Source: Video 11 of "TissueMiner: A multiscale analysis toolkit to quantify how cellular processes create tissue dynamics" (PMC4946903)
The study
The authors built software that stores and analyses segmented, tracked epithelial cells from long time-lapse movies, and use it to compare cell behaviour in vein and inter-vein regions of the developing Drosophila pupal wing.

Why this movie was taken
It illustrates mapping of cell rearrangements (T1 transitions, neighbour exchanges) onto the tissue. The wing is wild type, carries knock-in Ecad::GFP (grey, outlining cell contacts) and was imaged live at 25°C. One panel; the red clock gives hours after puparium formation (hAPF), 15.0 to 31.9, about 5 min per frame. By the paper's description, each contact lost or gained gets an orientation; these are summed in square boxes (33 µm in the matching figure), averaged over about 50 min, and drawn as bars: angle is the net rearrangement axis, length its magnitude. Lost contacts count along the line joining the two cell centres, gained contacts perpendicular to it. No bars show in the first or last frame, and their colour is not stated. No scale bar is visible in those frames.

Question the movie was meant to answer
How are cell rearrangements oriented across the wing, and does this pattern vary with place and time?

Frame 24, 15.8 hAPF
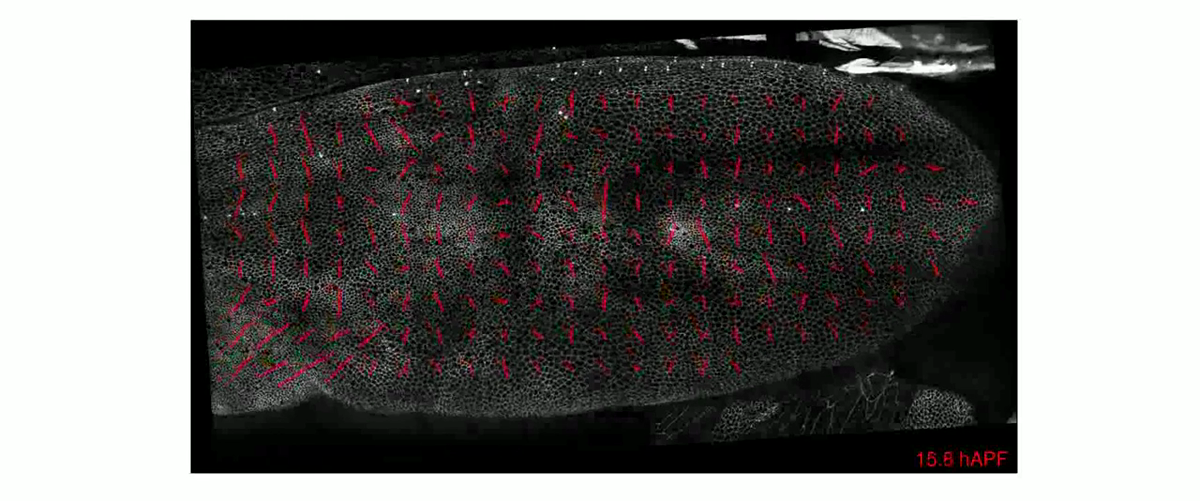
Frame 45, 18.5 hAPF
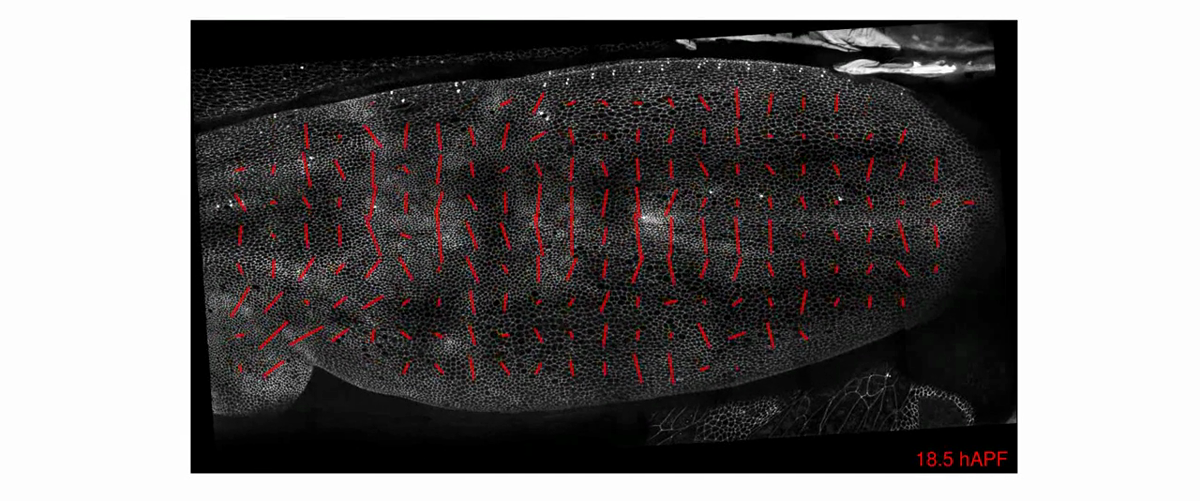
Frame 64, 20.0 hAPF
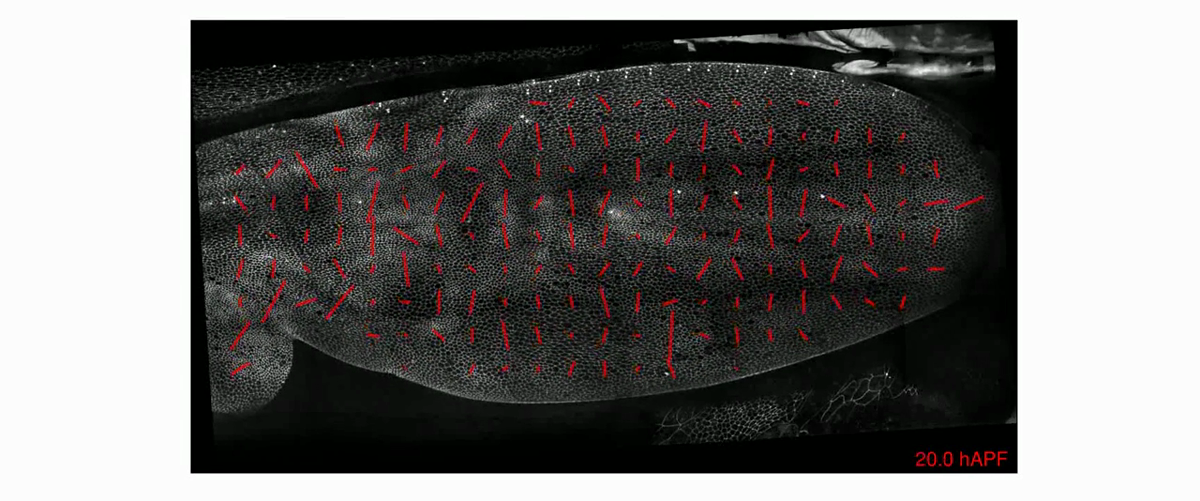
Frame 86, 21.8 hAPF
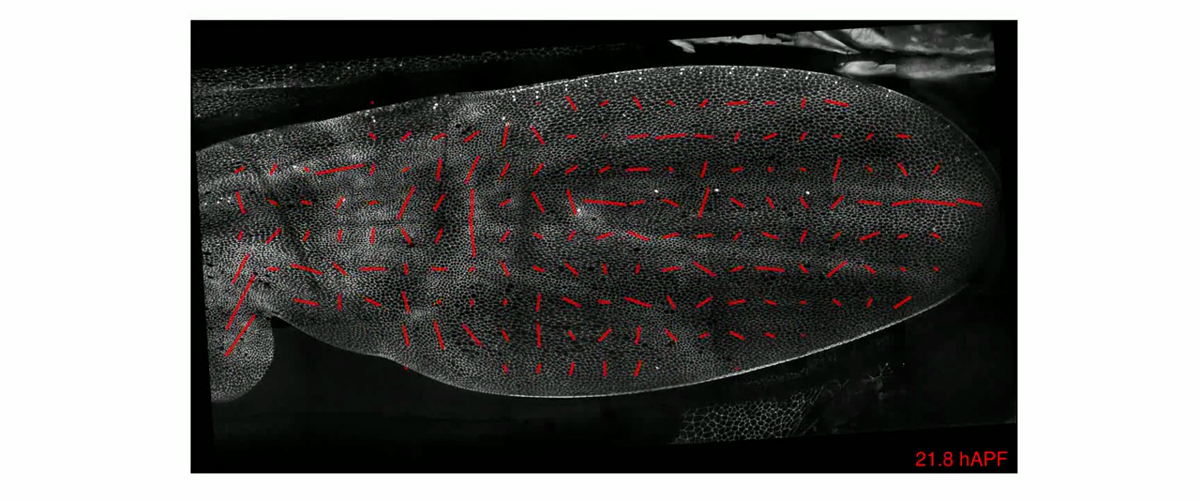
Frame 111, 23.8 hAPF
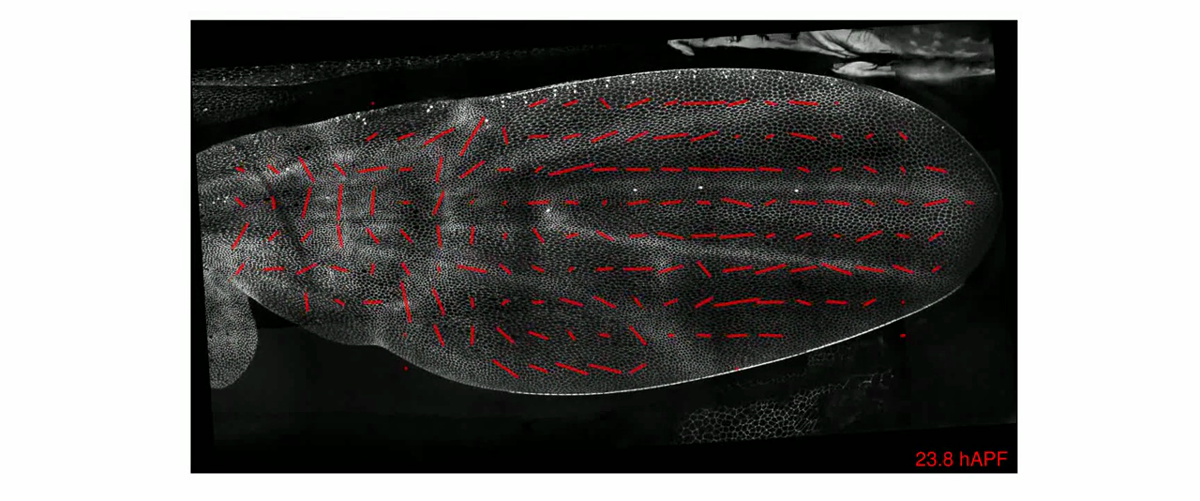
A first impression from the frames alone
Loss of the early anterior-posterior T1 bias may track the end of a division wave. Seen at low resolution: large dark, rounded cells are frequent in the central hinge-blade belt in the early frames, then appear more in the blade, and look sparse by about 22-23 hAPF. The early T1 bias strengthens in a similar belt and is lost from the blade over about 20-22 hAPF. Inference: these cells are probably mitotic. Oriented divisions that lengthen tissue may be followed by daughters re-intercalating across that axis, so early T1s could partly be packing correction after division, and cessation of division could permit the sign change.

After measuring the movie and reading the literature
Dividing cells may not explain early cell swaps
In one fly pupal wing, cell division fades at about the time neighbour swapping changes direction in the blade, but the early swapping bias is about as strong where little oriented division is recorded, and near the hinge it outlasts the main division wave by about four hours, so division is unlikely to be its main cause, although the direct test of swaps by recent daughters was not possible here.

The decisive tests are missing: I could not classify T1s by whether they involve recent daughters, and I found no published T1 axes for division-blocked pupal wings. What follows is one wing, 131 boxes, net orientations only.

Early in pupal wing remodelling, cells swap neighbours in a way that would widen the wing (AP); later the swaps lengthen it (PD). The first reader suggested that early swaps are partly packing corrections after PD-oriented divisions, and that the end of division lets them turn. Videos 10 and 11 draw division and T1 bars on one grid, so part of this can be checked.

The time courses are as described for the blade. The T1 bias strengthens to 19 h and changes sign at about 21.6 h; net division is PD, peaks near 20 h and is almost gone by 23-24 h. Generation and vein movies show the division wave directly. Dark cells are visible, but my automatic count failed and showed no decline.

The causal link is not supported as the main driver. AP bias is about equal in boxes with least and most net division in three time windows. At 18.5-20 h, 518 of 518 box-times past most of their division are still AP. In 32 boxes net division is itself AP, and so are the T1s. The belt reverses at 23.5 h, four hours after its main division wave, though a smaller rise in division follows near 22 h.

Several measurements point the other way. Blade boxes that finish dividing later reverse later (rho 0.65, n=82; 0.55-0.67 after removing position), and at 21-22.5 h box-times with more division are more AP. T1s weakly anti-align with same-box divisions (r=-0.087, about 2.5 SD), without a clear delay; the 50-min averaging would blur a short one. A minor division-linked component, or a common local cause, is therefore not excluded. Unoriented divisions would be invisible in these bars.

The paper plots both time courses over 3 wings, even in one panel (Fig 5E), and explains the turn as stress-induced PD T1s overtaking autonomous AP T1s from about 22 h. The nearest paper, PMC4574473, supports this with severed wings; that mechanism is theirs and was not tested here. It blocked division with cdc2, but I found only cell elongation and area reported. In the notum, blocking division alters rearrangements (PMC4811803). The observation is mostly in print; a small residue remains to be tested.

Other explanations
(a) T1s mainly correct packing after oriented division, and its end permits reversal: about 10%. For: matched blade timing (rho 0.65, n=82); same-box high-pass r=-0.087 against a shift null of SD 0.035 (about 2.5 SD; at least one of 158 shifts was lower, -0.097). Against: r squared under 1%; centred on 0 to +10 min and symmetric (-0.064 at -20 min, -0.065 at +20 min), although the 50-min averaging could hide a short delay; opposite sign at 15.9-17.9 h (+0.050); flat dose response; belt mismatch, with rho -0.35 (n=48), partial -0.22 and -0.01; all-box rho -0.09, partial -0.27.
(b) Division adds a minor component to a division-independent bias in the blade: about 20%. For: same evidence, r=-0.122 at 19.4-20.9 h. Not excluded; a common local cause, such as stress or contact changes scored around rounding cells, would look the same.
(c) Display or codec artefact: about 2%. The reversal is in the paper's own plots; degraded frames are early only.

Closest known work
Nearest: PMC4574473 (opened). Same wing stage and group: AP then PD T1s, PD divisions in phase I; concludes AP T1s are autonomous and PD T1s stress-dependent. It made division-blocked cdc2-E1-E24 wings, but the passages I found report only final cell elongation and area, not T1 axes. Left as new: only the box-by-box comparison of T1 with division in one wing, which is mostly negative. 
PMC4811803 (opened): blocking division in the notum changes rearrangements, so coupling is known in another fly tissue. 
PMC10843330 (opened): core PCP mutants leave global rearrangement patterns largely unperturbed; division dependence not tested in passages seen. 
PMC12324399 (abstract only): mitotic rounding and basal contact rearrangement in a mammalian epithelium.

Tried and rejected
Dark-cell counting: not specific, no decline seen, planned validation against the generation movie gave no output; not used for or against. First script failed on a missing module. First grid had a wrong row phase and was redone. Label permutation gave r=-0.131, p<0.001 but ignores spatial autocorrelation; high-pass filter and shift null reduce it to -0.087, about 2.5 SD. Positive correlation at +30 to +40 frames (0.118, 0.138) falls to 0.045 at +30 after high-pass; read as regional trend. An isolated outlier at frame 106 in the first extraction was not pursued.

